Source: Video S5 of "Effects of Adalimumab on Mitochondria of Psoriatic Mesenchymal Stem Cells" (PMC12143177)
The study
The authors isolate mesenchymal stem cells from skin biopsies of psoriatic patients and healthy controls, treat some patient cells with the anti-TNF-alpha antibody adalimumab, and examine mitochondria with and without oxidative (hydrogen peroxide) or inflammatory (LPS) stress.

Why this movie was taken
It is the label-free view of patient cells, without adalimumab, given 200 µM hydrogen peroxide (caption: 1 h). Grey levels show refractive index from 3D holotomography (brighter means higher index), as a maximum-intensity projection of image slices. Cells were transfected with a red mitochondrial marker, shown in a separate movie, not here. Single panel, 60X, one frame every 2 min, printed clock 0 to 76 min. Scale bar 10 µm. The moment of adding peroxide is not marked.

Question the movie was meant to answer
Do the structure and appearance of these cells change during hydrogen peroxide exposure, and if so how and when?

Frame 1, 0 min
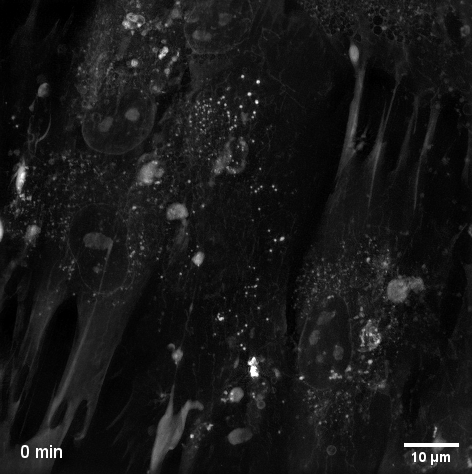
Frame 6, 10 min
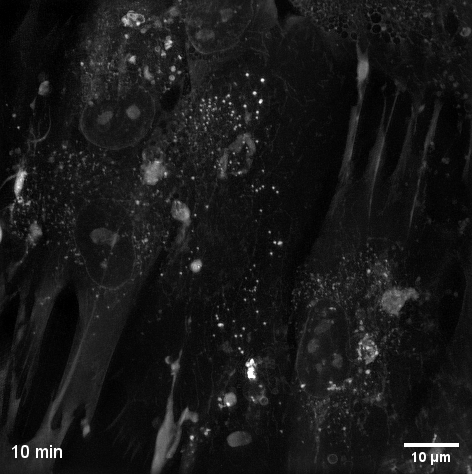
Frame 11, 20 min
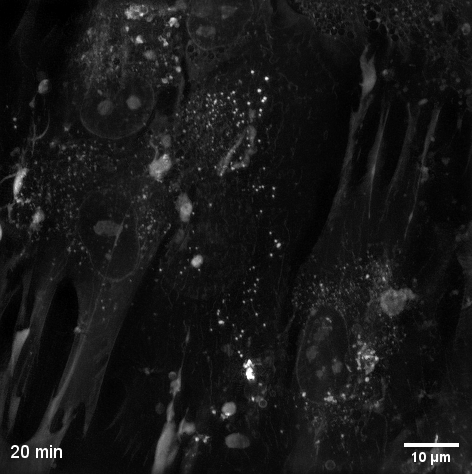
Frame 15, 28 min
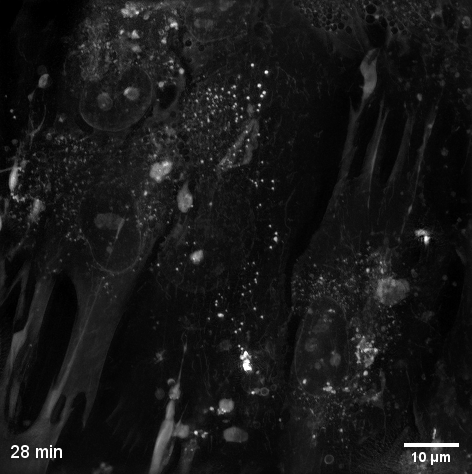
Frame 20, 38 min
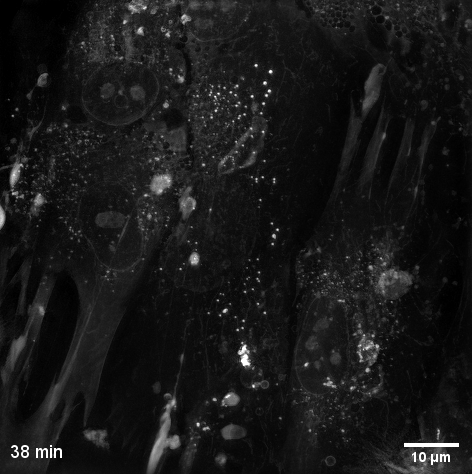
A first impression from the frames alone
A straight fibre over or in the left nucleus withdraws toward the nuclear rim that faces the trailing extension. The fibre starts at the edge of the large nucleolus and runs toward the trailing extension, where a similar line continues in early frames. It leaves the nucleolus, shortens from that end and becomes a stub at the rim by about 66 min, with a faint thread continuing beyond the rim at 72 min. Withdrawal from one end favours a cable released at its far anchor. An actin-cap cable, a nuclear groove, or a stress-induced intranuclear actin rod could all look like this. Actin rods are known in stressed cells, but the apparent continuation outside the nucleus argues against a purely intranuclear rod (inference).

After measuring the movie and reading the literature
Dense fibre slides across a nucleus to its edge
In one patient cell filmed under peroxide, a straight dense fibre lying across the nucleus in the image stayed put for about half an hour and then slid to the nuclear edge facing the cell's thinning tail; what it is made of, and whether peroxide caused this, were not tested.

The tests that would identify this fibre cannot be run here: there is no actin label, no depth (the file is a maximum projection) and no untreated movie. What follows concerns one fibre in one cell.

The fibre is real. In 6 of 6 frames tested its ridge strength exceeded every parallel line compared in the same nucleus (42 of 42). Its bright part, about 3 µm long, sits beside the large nucleolus from 8 to 34 min. Between about 40 and 64 min it moves along its own line to the rim facing the tail, and a stub stays there in 11 of 11 frames from 56 min. The first reader's description holds, with a correction: the dense part mostly slides and then compacts, rather than simply shortening.

Part of the motion is the nucleus. From 44 to 70 min the nucleolus rises about 3 µm and the fibre's upper end goes about 2.5 µm the other way, while settled debris is static. A small ring gives a different reference and would halve the nuclear part; the slide relative to the nucleus does not depend on either. Nucleolus and rim stay visible, so loss of focus does not explain it. The tail thins over the same period.

A perinuclear stress fibre is the best reading, at about 60%. For it: straightness, and a line outside the nucleus near its extrapolation in 6 of 9 frames. Against it: that search was narrow and had no null; whether the stub ends outside the nucleus is only partly supported, since the right-hand rim fit says yes in 6 of 6 late frames but the left-hand fit is unreliable and granules merge with the stub. The brightness step across the line rises before it falls, so a simply closing groove is not supported. No abrupt recoil is seen, so release of a tense cable is not shown. A nuclear fold, another extranuclear object or an intranuclear rod remain possible.

No similar slide was seen by eye in 0 of 6 readable nuclei of other movies or in the two other nuclei here. Peroxide as cause is untested.

The paper uses this field only for a neighbouring cell's mitochondrion (Figure 2a); its other figures show nothing on this. Cables indenting nuclei, nuclei moving relative to cables and stress-fibre loss at this dose are known. The original 3D stack could decide whether the fibre lies above, below or inside the nucleus.

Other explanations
1. Membrane- or cytoplasm-filled nuclear fold, perhaps held by a cable, that moves as the nucleus moves (about 18%). For: tapered body, brightness step across it, angular rim at the line. Against: a line of similar direction continues outside.
2. Other extranuclear object: vesicle tubule, mitochondrion, part of a neighbouring cell, surface ridge (about 13%). For: a bright particle leaves its upper end at 54-58 min, and granules join the stub late. Against: straight, near-collinear with the tail line. Not excluded; this cell is unlabelled.
3. Intranuclear actin/cofilin rod (about 8%; raised after). For: known stress response. Against: already present at clock 0; outside line; the stub lies beyond the right-side rim fit in 6 of 6 late frames. The left-side fit does not confirm this.
4. Focus, drift or display artefact (about 1%). Against: nucleolus and rim stay visible; settled debris is static.

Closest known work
Nearest opened: PMC5730574 (passages), actin cap cables leave indentation marks in lamin A/C. Same: cables across the nucleus; differs: stretched mouse fibroblasts, labelled, cables forming.
PMC9120458 (passages) and PMC8043254 (passages): nucleus moves with dorsal cables and past immobile ventral stress fibres. Same: relative motion of nucleus and cables; differs: labelled wound-edge fibroblasts.
PMC4489912 (passages): 200 µM H2O2 for 4 h reduces stress fibres in mouse fibroblasts. Same dose; differs: fixed cells, longer.
PMC8635511, PMC5225641, PMC5053997 (not opened, search openings only): stress-induced actin rods, the rival.
Left as new: only one label-free time course of one fibre sliding to the rim; two searches for such imaging found no match.

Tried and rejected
- Pure nuclear motion past a fixed fibre: rejected for frames 23-36, the fibre's upper end also moves while settled debris is static.
- Ring as substrate reference: it moves differently from the debris; conflict reported.
- Intensity centroid and unfiltered kymograph: contaminated by the small nucleolus and granules.
- Rim-crossing test: right-side fit usable, left-side fit unreliable, so my first claim that the segment clearly crosses the rim is withdrawn to "partly supported". In frame 28 the stub detector picked a granule.
- "Groove closes as the fibre leaves": withdrawn, the brightness step rises first.
- Mitochondrial identity through S6: not testable.

